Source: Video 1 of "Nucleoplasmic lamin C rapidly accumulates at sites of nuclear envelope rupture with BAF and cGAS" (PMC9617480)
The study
The authors use a focused laser to rupture a small region of the nuclear envelope in cultured mouse embryonic fibroblasts (MEFs), and use immunofluorescence and live imaging to study how the different lamin isoforms, structural proteins of the nuclear lamina, behave afterwards.

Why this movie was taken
It belongs to a set in which each lamin isoform, tagged with mEmerald, was followed live after laser damage. It shows a wild-type MEF in two side-by-side grey-scale panels of the same field. Left: mEmerald-lamin C (mEmerald-LC), transiently expressed at low level. Right: NLS-sfCherry, a fluorescent protein with nuclear localization signals, used to report whether the nuclear envelope is intact. After the first image, a 2-µm spot at the nuclear edge was irradiated with a 405-nm laser for 10 s while imaging continued; the yellow arrowhead marks the targeted site. Confocal microscope (FV1000), one frame every 10 s; the printed clock runs from 0 to about 5 min 10 s. Scale bar 5 µm.

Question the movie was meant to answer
Does the distribution of lamin C change after laser damage to the nuclear envelope, and if so where and when, and how does the NLS-sfCherry signal behave over the same period?

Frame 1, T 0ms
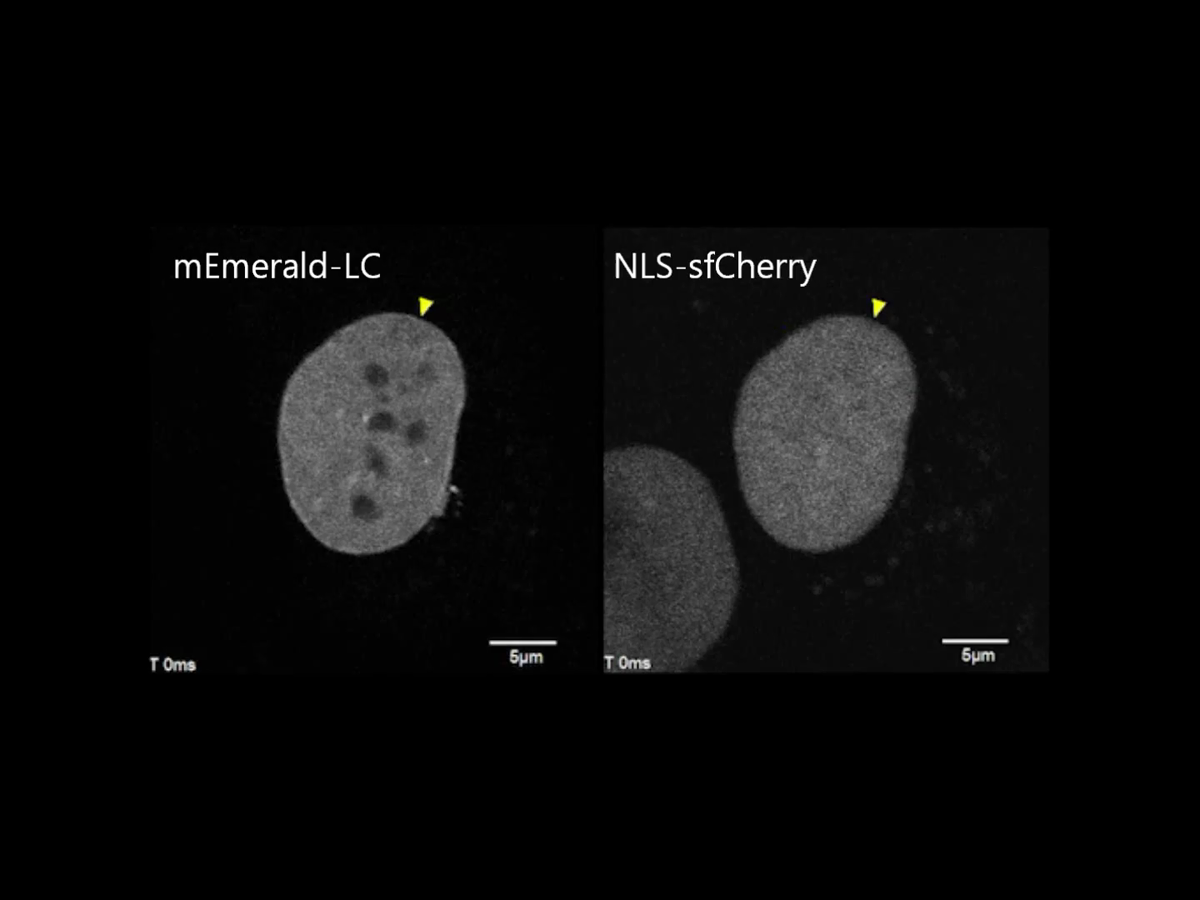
This fibroblast nucleus is still sealed. The nuclear envelope, two membranes pierced by nuclear pores, separates chromatin from cytoplasm, and importins keep loading NLS-sfCherry through the pores. The reporter therefore fills this nucleus and its neighbour while the cytoplasm stays nearly dark, which requires both an intact barrier and working import.

Beneath the inner membrane lies the lamina, a meshwork of lamin filaments that gives the envelope mechanical support. Lamin C is an A-type lamin, spliced from the same gene as lamin A. It lacks the farnesylated tail through which prelamin A transiently associates with membrane, and other work finds a substantial mobile pool of it in the nucleoplasm. This cell fits that picture: mEmerald-LC forms only a faint rim and is abundant throughout the interior, except in several dark bodies that are most likely nucleoli. Some of the interior signal could come from lamina above and below the focal plane, but the sharp nucleolar exclusion argues for a real nucleoplasmic pool. The neighbour lacks visible mEmerald-LC, as expected from transient expression.

The laser will injure the envelope at the arrowhead, where neither protein is yet locally enriched or depleted. The test is whether lamin C redistributes to the wound, and whether NLS-sfCherry leaks out and is later re-imported.

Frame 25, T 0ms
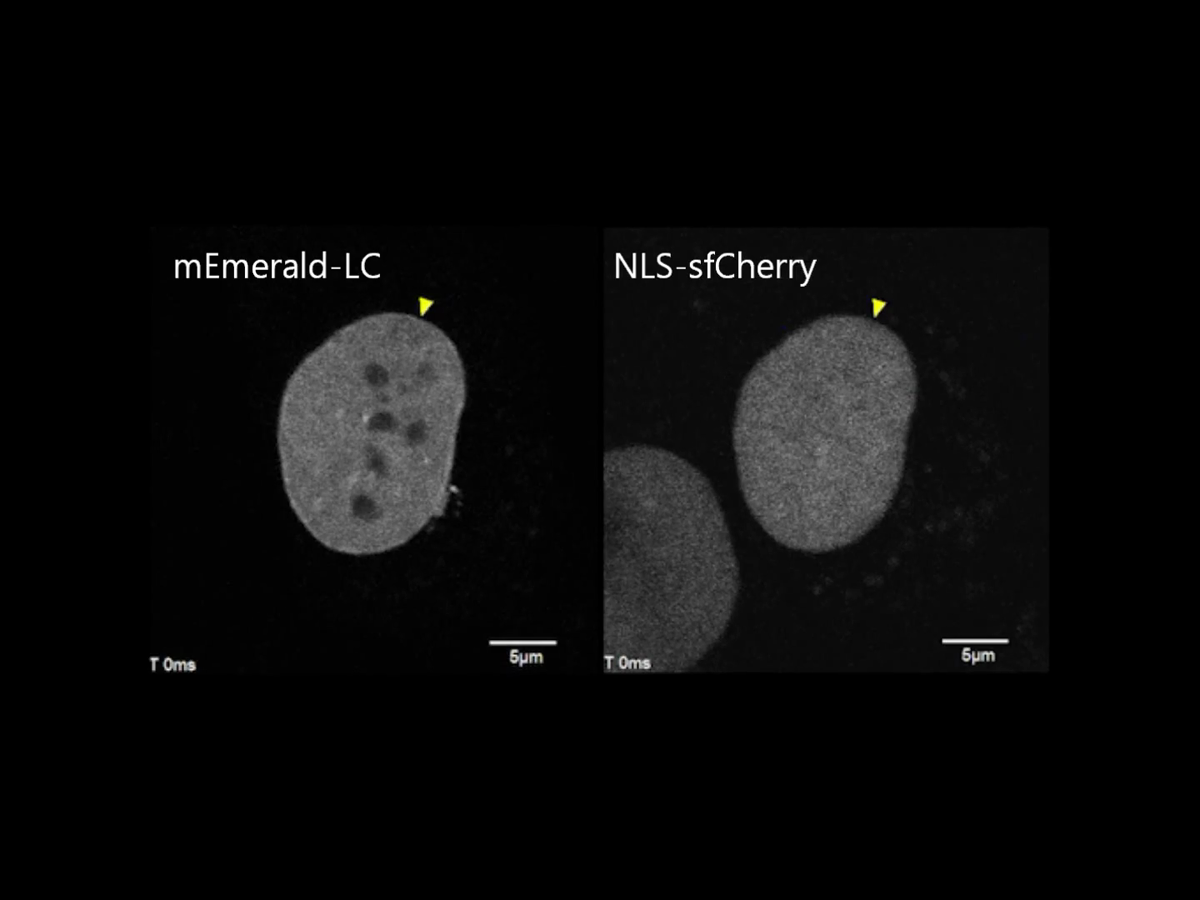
The nucleus is still in its pre-injury state. The clock has not left zero, so this is the same first time point held on screen, and no biological time has passed. NLS-sfCherry remains confined to both nuclei, and mEmerald-LC keeps its faint rim, its interior pool and its exclusion from the probable nucleoli, with nothing gathering at the arrowhead.

Because this is one held image, it cannot show that either protein is stable over time, nor whether individual lamin C molecules are moving. It does give the reference for judging the injury. The untargeted neighbour will control for bleaching by imaging, but not for bleaching by the 405-nm beam itself, which can drain a mobile fluorescent protein from a whole nucleus through one spot. A breach would therefore be best shown by NLS-sfCherry appearing in this cell's cytoplasm, or by loss that outpaces the neighbour after the beam is off. mEmerald-LC rising at the targeted edge above the rest of the rim would indicate local recruitment.

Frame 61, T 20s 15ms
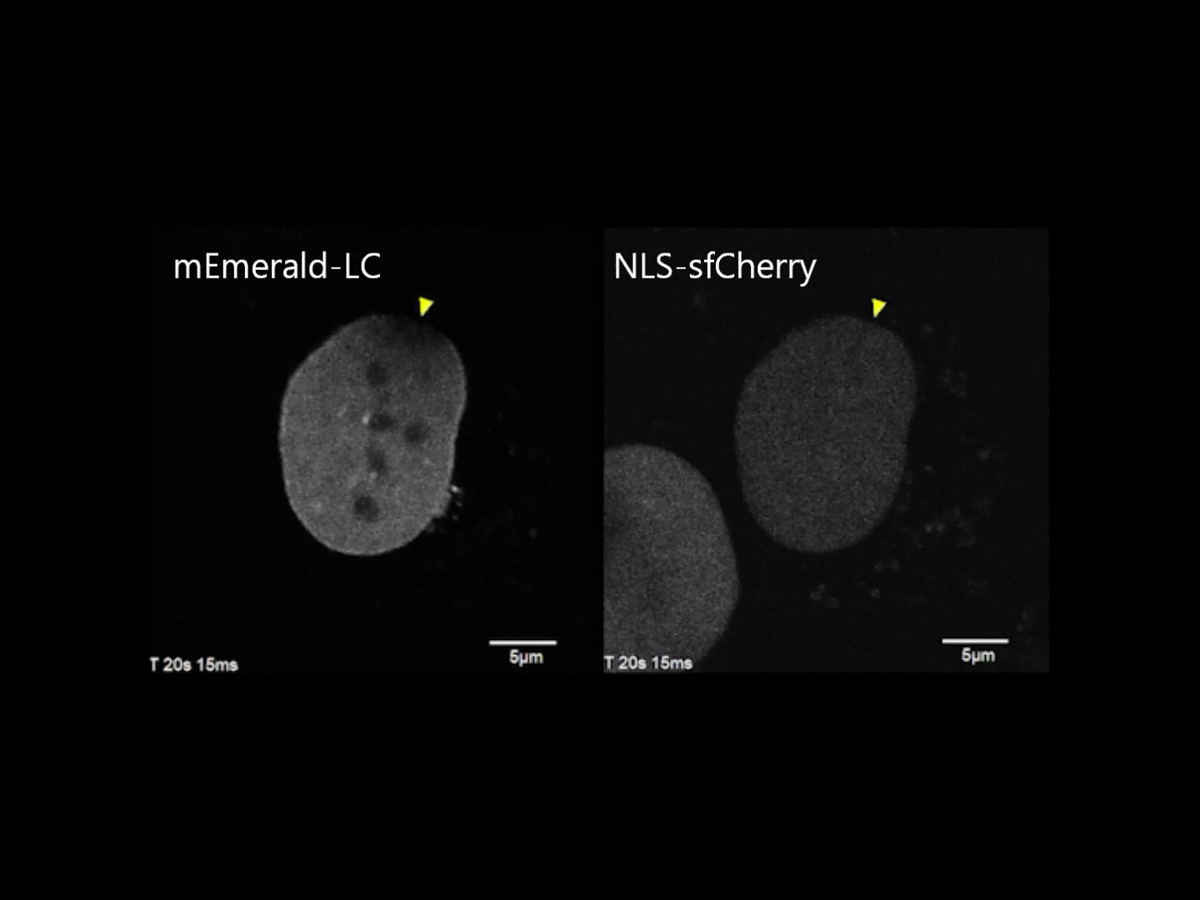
The laser has most likely breached the envelope, and the nucleus is losing its reporter. NLS-sfCherry falls by about a fifth at 10 s, most near the arrowhead, then by about 60% across the whole nucleus at 20 s. The untargeted neighbour dims by only about 4%, so bleaching by imaging cannot explain the loss. The fairly even fall shows that the reporter mixes through the nucleoplasm within seconds.

The cytoplasm around the nucleus does not yet brighten. Escaping reporter may be too dilute to see, but the 405-nm beam probably also bleaches mobile reporter as it passes the target; in a companion movie of this study, an sfCherry reporter in the cytoplasm goes dark around the irradiated spot. How much of this first drop is leakage is therefore uncertain.

mEmerald-LC forms a sharp dark patch at the wound by 10 s, which becomes shallower and broader by 20 s, and the interior has then dimmed by about a fifth. Bleaching by the beam is the likeliest cause, with unbleached molecules from the nucleoplasmic pool mixing in, although local lamin loss or leakage may contribute. The rim far from the wound dims less, as expected for lamin C held in filaments. No lamin C enrichment is visible at the wound yet.

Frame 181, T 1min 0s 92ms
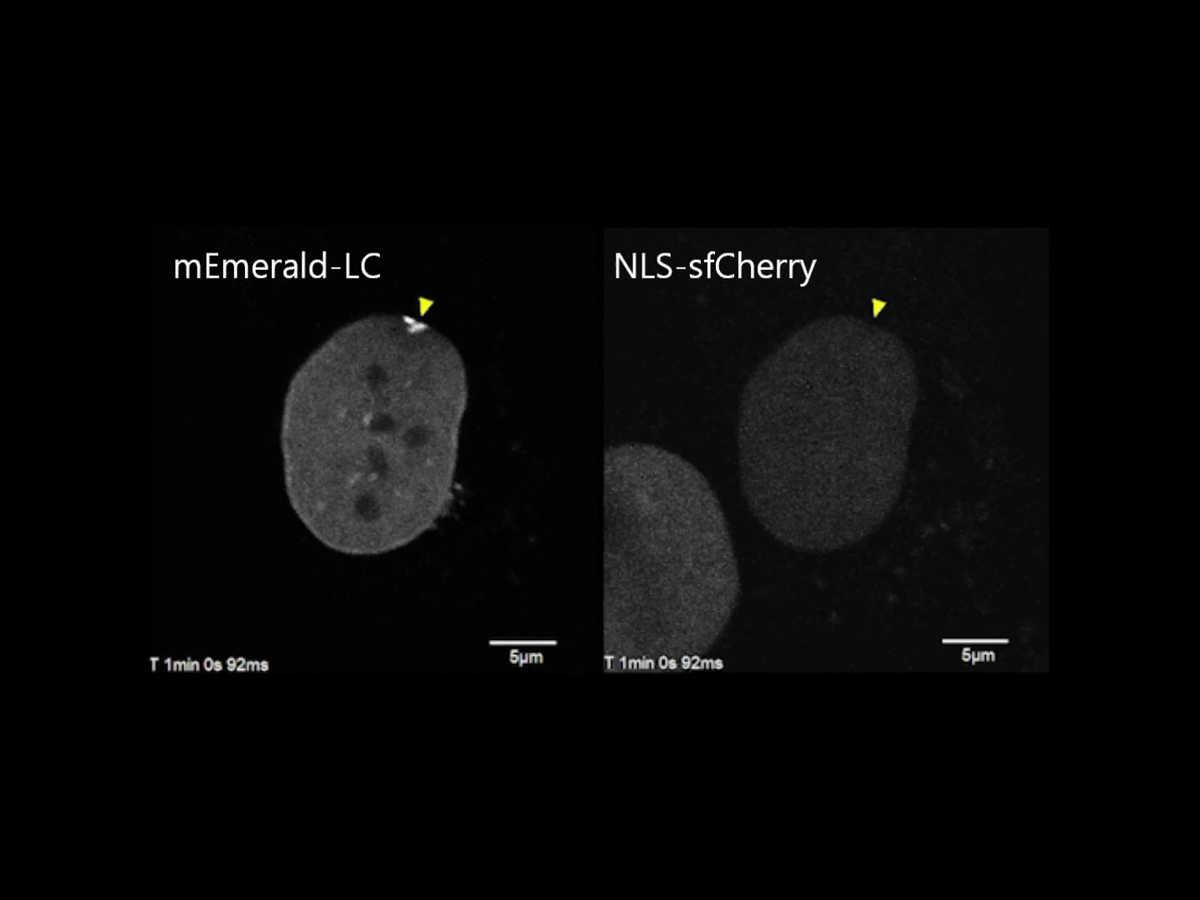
The nucleus is now concentrating lamin C at its wound while its barrier is still failing. By 30 s the dark patch has partly filled in, and mEmerald-LC begins to gather as faint specks at the targeted edge. It is distinct by 40 s and brightens steeply to 60 s, forming compact, irregular streaks far brighter than the intact rim. Recovery from bleaching would only restore the original level, so this is true local accumulation.

The speed rules out new synthesis and fits diffusion of the nucleoplasmic pool followed by capture at the wound. A companion movie of this study supports that source: after the nucleoplasmic mEmerald-LC was bleached, no bright deposit formed at the rupture. The interior here dims by roughly a tenth between 20 and 60 s, but bleaching and leakage can contribute. The captor is not visible. In other work BAF binds exposed DNA and recruits mobile A-type lamins to ruptures (PMC8909658), so it is a likely candidate.

NLS-sfCherry falls by a further sixth between 20 and 60 s, against about 6% in the neighbour, and a faint reporter haze begins to appear in the cytoplasm around this nucleus. That is better evidence of leakage through an open envelope than the first drop was. Lamin C therefore accumulates before any visible re-import, and its arrival alone does not show that the hole is sealed.

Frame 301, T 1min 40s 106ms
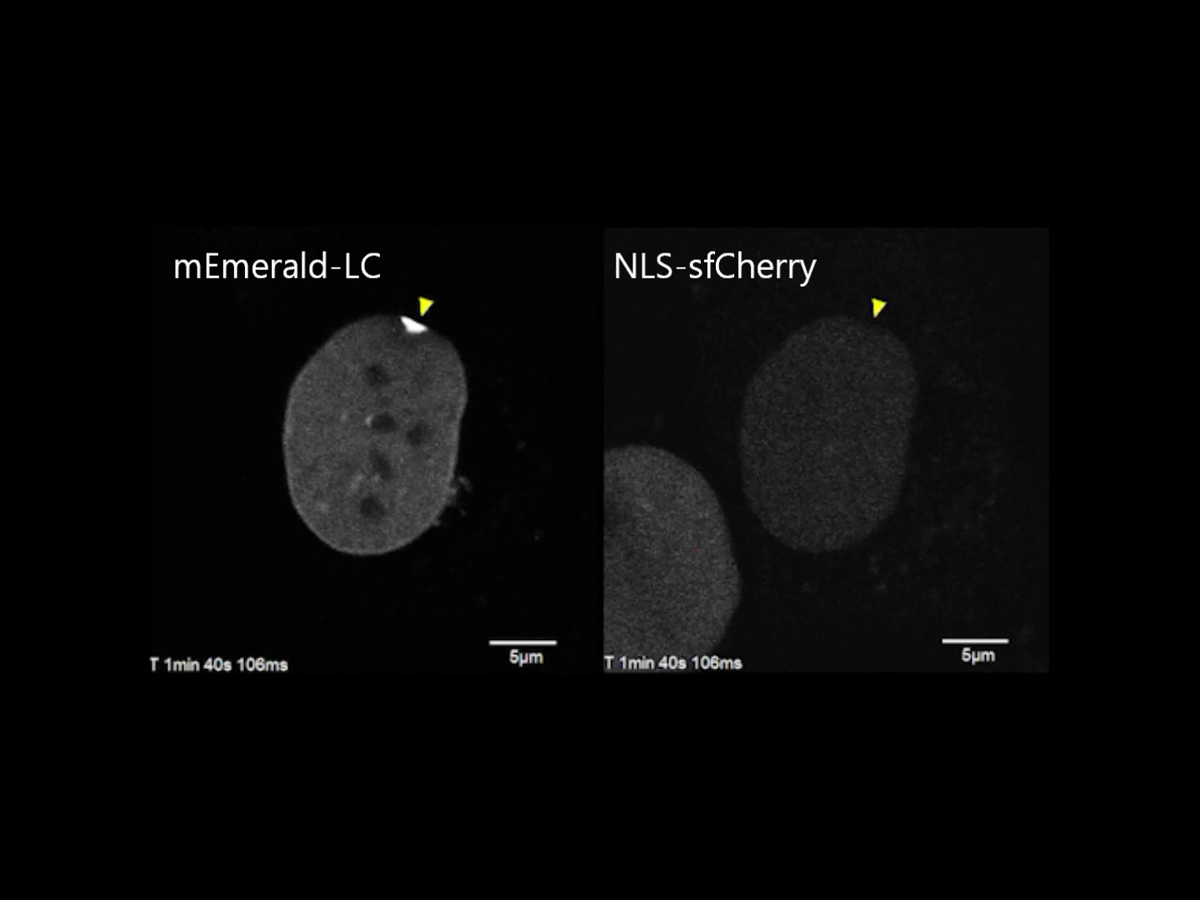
The nucleus is consolidating its lamin C deposit rather than spreading it. Between 60 and 80 s the streaks of mEmerald-LC thicken and merge, and by 100 s they form one solid, wedge-shaped plaque about 2 µm along the edge and 1 µm deep. It stays close to the size of the targeted spot, so the binding sites are probably confined to the exposed chromatin or damaged envelope. In other work BAF recruits nucleoplasmic lamin C into a comparable plaque within about a minute of rupture (PMC11123513). The signal is close to saturation, so its outline reports continued filling better than its brightness does.

The rim just beside the plaque stays dim, at about 60% of the rim far from the wound. Lamin C built into the lamina therefore does not slide in from the sides or exchange quickly, which again favours the nucleoplasmic pool as the source. The nucleoplasm just inside the plaque is also darker than the rest, through local capture, residual bleaching or both.

NLS-sfCherry keeps draining. It falls faster than in the neighbour, while the haze in the surrounding cytoplasm strengthens, so reporter is visibly escaping. The nucleus is still much brighter than its cytoplasm, so the two have not come into balance. Net re-import is not visible, despite the dense plaque.

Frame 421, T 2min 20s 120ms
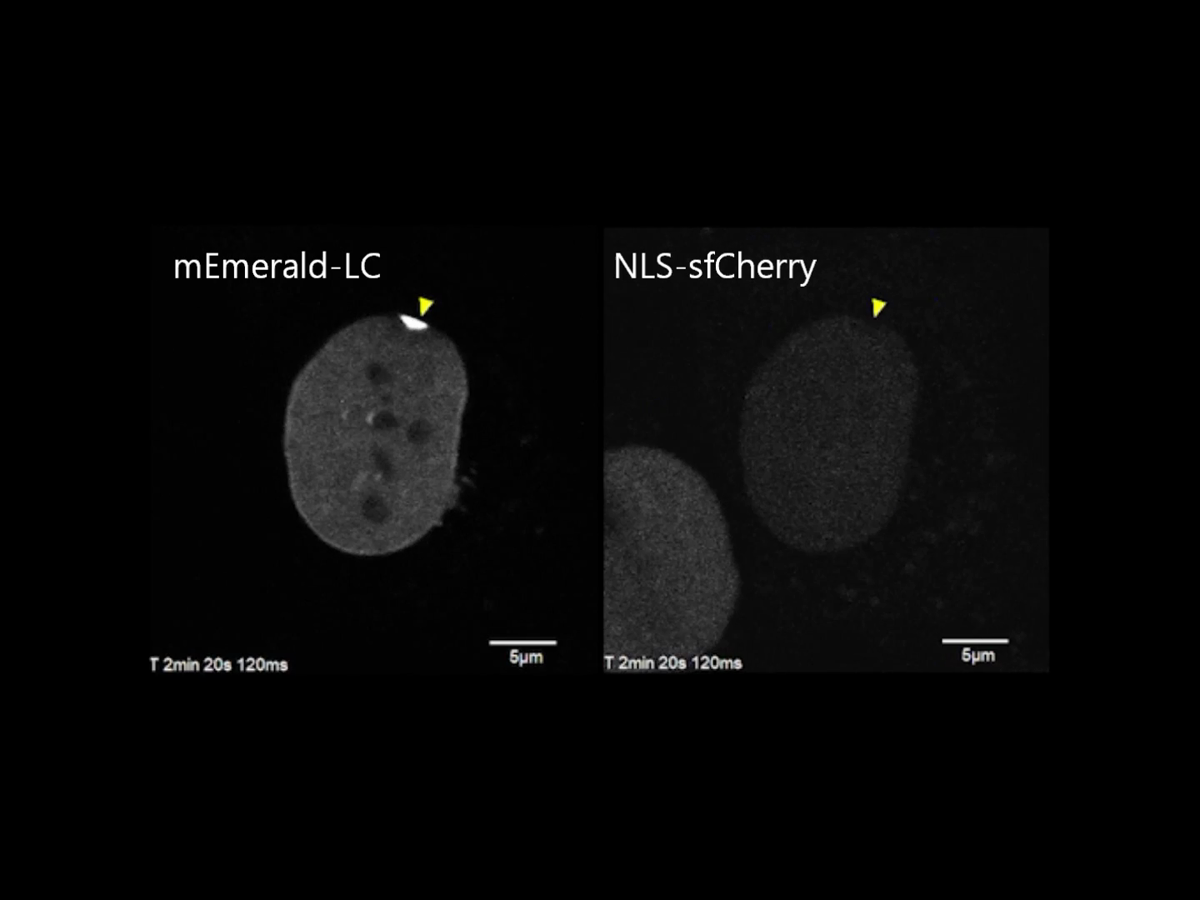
The nucleus is now holding its lamin C plaque in place while its reporter goes on leaking. mEmerald-LC stays as one compact wedge at the wound, filling out slightly and not creeping along the adjoining rim, which remains dim. The fast phase of visible growth therefore seems to be over, probably because the local binding sites are bounded. Saturation could hide continued loading, and a steady plaque could still be exchanging molecules with the nucleoplasm.

The darker nucleoplasm beneath the plaque has become a little shallower but persists. A freely mobile pool should have erased a bleach mark by now, so ongoing capture, a slow-moving bleached fraction or laser-altered chromatin that holds less lamin C are better explanations than simple leftover bleaching.

NLS-sfCherry falls by about 13% over these 40 s, while the neighbour falls by about 5%, and the cytoplasm around the wounded nucleus stays hazier than before injury. The difference fits slow net escape on top of imaging bleaching. More than two minutes after injury, the envelope is therefore probably still leaking faster than import can refill the nucleus, whether because the hole is open or because import is also weakened, for instance by a disturbed Ran gradient.

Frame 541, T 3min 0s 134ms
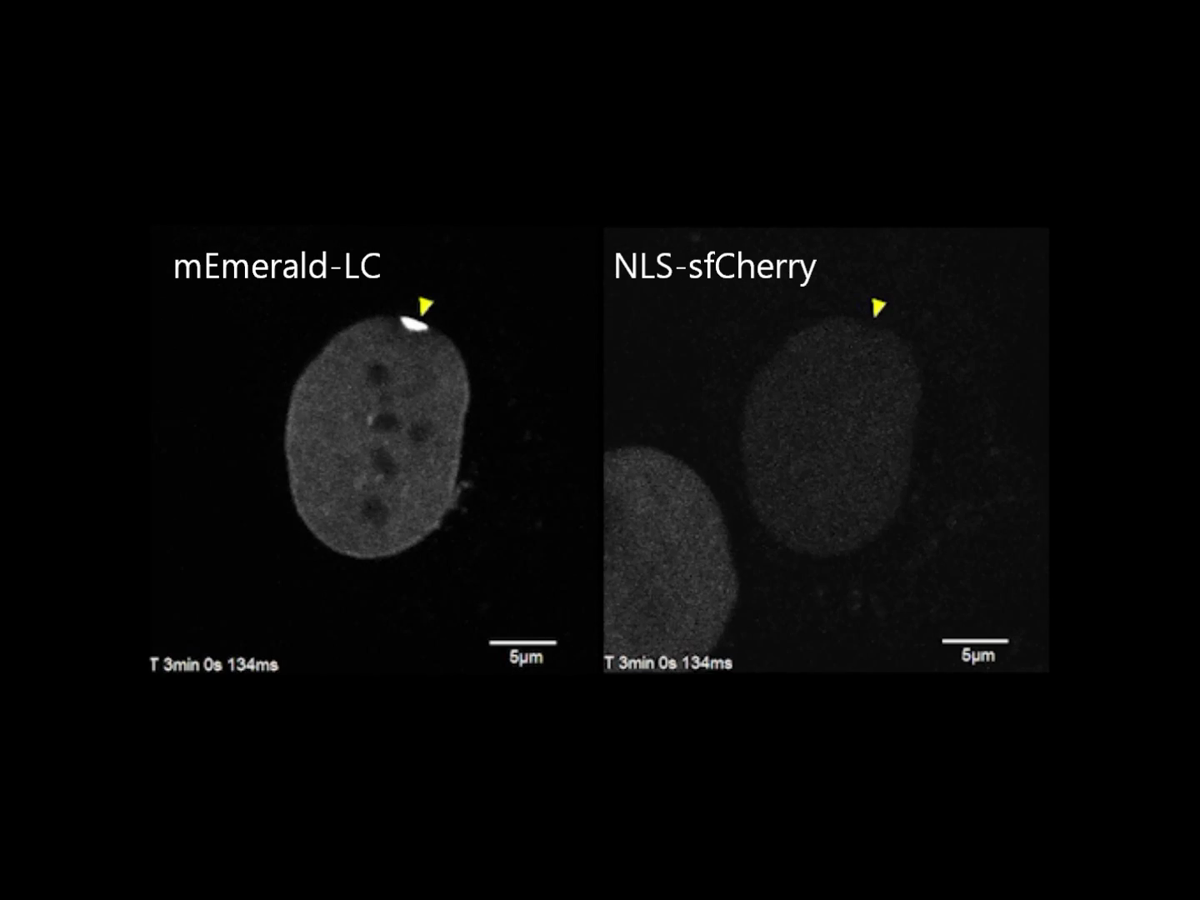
The nucleus keeps its lamin C plaque in a steady state, while its reporter still drains slowly. mEmerald-LC holds the same compact wedge for these 40 s without spreading along the rim, so the deposit is not a brief pulse of binding. It is probably held by stable binding sites or by lamin–lamin assembly; in other work, A-type lamins at ruptures start out mobile and become progressively stabilized (PMC8909658). Saturation still hides any slow loading or exchange, and the nucleoplasm just beneath remains slightly depleted.

NLS-sfCherry stays low at three minutes and falls by a further 7–8%, against about 3% in the untargeted neighbour. Imaging bleaching therefore explains only part of the decline, and the rest fits a small continuing net loss from the nucleus. No recovery is under way. A dense, lasting lamin C plaque has not been enough, so far, to restore nuclear accumulation, whether the remaining fault is a leak or weak import.

